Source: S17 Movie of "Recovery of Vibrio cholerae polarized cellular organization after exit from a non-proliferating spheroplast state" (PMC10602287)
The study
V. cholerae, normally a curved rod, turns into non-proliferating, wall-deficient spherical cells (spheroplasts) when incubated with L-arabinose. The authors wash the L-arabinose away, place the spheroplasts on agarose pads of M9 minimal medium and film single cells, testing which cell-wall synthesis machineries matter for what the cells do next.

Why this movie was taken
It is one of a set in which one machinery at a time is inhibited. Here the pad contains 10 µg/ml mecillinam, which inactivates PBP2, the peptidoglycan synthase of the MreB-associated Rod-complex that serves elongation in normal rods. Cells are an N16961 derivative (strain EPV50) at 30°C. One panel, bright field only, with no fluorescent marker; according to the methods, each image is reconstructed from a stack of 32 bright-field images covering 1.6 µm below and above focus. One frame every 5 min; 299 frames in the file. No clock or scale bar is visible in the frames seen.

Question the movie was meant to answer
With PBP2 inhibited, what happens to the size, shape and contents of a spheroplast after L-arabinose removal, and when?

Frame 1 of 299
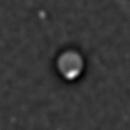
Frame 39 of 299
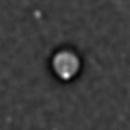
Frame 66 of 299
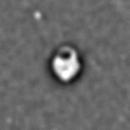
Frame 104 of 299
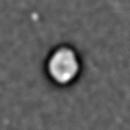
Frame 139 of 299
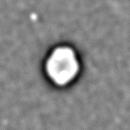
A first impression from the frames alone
Cytoplasm folds round a pocket, and one thin arm closes over it. Seen: the rounded end flattens (frame 52), becomes a deep pocket between two horns (frame 60), and a thin arc from one flank then nearly closes over it (frames 66-69). The outer boundary stays almost round. Before this the cell was quiet for over 3 h. Inference: inner membrane is remodelled round periplasm inside a roughly constant outer membrane, through excess inner membrane area, cytoplasmic water loss or periplasmic osmotic swelling. The one-sided closure is unexplained; a purely passive buckle might close more evenly. Per the notes, untreated and A22-treated cells also form pockets, so PBP2 activity is not needed.

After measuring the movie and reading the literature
Recovering bacterium swallows its own swollen periplasm
In one wall-less Vibrio cholerae cell with the elongation enzyme PBP2 blocked, the cytoplasm folds around a pocket that is very probably excess periplasm; the paper already calls this 'periplasmic engulfment' and illustrates it with what appears to be this very cell.

What cannot be tested comes first. This movie has one cell, no fluorescent marker, a single reconstructed plane and 5-min steps, so the contents of the pocket and the force that makes it are inferred.

A V. cholerae spheroplast carries an excess of periplasm heaped on one side, and recovery begins by removing it. In this mecillinam-treated cell (1 of 1) the end away from the dense spot flattens, turns concave at frames 55-56 and is a deep pocket between near-equal horns by 60. Between 61 and 62 the left horn shortens and a faint blob appears in the mouth; by 64-65 it is continuous with the right horn. Solidity falls from 0.97 to 0.81 and recovers to 0.94 by frame 90, with outer area steady until frame 66. The gap around the pocket narrows from 115 to 40 degrees at frame 69, and is not closed then. The step is abrupt: mouth correlation drops to 0.858 while the body stays at 0.990 with zero best in-plane rotation. Brightness jumps at frame 66, after pocket and arc have formed.

A pocket appears in 4 of 5 other movies opened, one as a failed form. In both with a periplasmic marker (S1, S3), mCherry fills the notch. The cefsulodin cell (S12) enlarges without such a pocket to frame 113, but later shows dark holes and solidity of 0.878, so it is an imperfect negative. Together with the PBP1a localisation reported by the paper, it argues against a purely passive buckle without excluding a passive contribution.

One-sided closure, with a blob appearing first, is seen in both Rod-complex-inhibited cells (S17, and A22-treated S16). S1 closes more evenly by eye; my attempt to measure it failed. An off-centre annular lip seen in projection is the simplest reading. One-armed growth or a tilt cannot be separated from it.

The core is in the source paper. It names periplasmic engulfment, reports a bulge first in 93.5% of 820 reversion events, states that A22 and mecillinam slow but do not prevent it, and prints what appears to be this cell in Fig 2D, pocket at 300 min and arc at 400 min. The supplementary figures and the supplement passages read do not show this experiment. The starting anatomy was already described in antibiotic-induced V. cholerae spheres (PMC4401780). What remains is an undiscussed asymmetry in two cells, so I score it low.

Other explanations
1. Passive buckling (excess inner membrane, water loss, periplasmic swelling: the reader's mechanisms). For: outer area constant while cytoplasm projection dips 11%. Against: 1 of 1 cefsulodin cell enlarges without engulfing; PBP1a and FtsK at the rim in the paper. Not tested directly; as sole cause about 5%, as a contributor open.

2. Cell turning between frames 61 and 62, explaining only the asymmetry. Tested in-plane: best rotation 0 deg, lower body r 0.990 while the mouth drops to 0.858, so whole-cell in-plane rotation is rejected. Tilt or roll about the long axis is not excluded by 2D data; about 10%.

3. True one-armed growth from one flank. For: arc continuous with the right horn from frame 64. Against: blob precedes continuity in S17 and S16. About 20%.

4. Lip tip of the left horn severed and re-joined to the right. For: left horn shortens as the blob appears at its former tip. Against: no intermediate, one event. About 5%.

5. Focus, reconstruction or contrast artefact. For: background jump at frame 66. Against: pocket and arc precede it. Under 2%.

6. Internal vacuole as in enlarged spheroplasts (PMC7264237). Against: this pocket starts open at the surface.

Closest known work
PMC10602287 (opened; the source): same process, same drug, apparently same cell. Left over: the one-sided closure and the abrupt 61-62 step, visible in its Fig 2D 400' panel but not discussed in passages read.

PMC4401780 (opened by keyword): in antibiotic-induced V. cholerae spheres the periplasm is condensed into one compartment, pushing the cytoplasm aside inside a mostly circular outer membrane. Same starting anatomy; engulfment not in the passages read.

PMC7264237 (opened by keyword): vacuoles and large periplasm in enlarging spheroplasts; different structures.

Reference 49 of the source is cited there for the same aPBP/Rod-complex division of labour in antibiotic-induced spheres. Searches did not return an identifiable match; not opened, so it may already describe closure geometry.

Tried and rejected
Checks failed with errors; replaced by a check. A check's ring measure is valid only for S17 frames 56-80 (pocket finder hit the box corner at 55 and 81) and gave apparent gaps of 105-175 deg in S16 through frame 98 because that pocket exceeds the ring; repeated with a larger ring in a check (135 deg at frame 58, 60 at 64, 20 at 72, still 20 at 95, 0 at 100). In a check the S1 pocket minimum landed on box edges in most frames, so S1 closure is by eye only. Cytoplasm area dip not used as water loss. My earlier 'no pocket in cefsulodin' is narrowed to frames up to 113, because holes appear later.

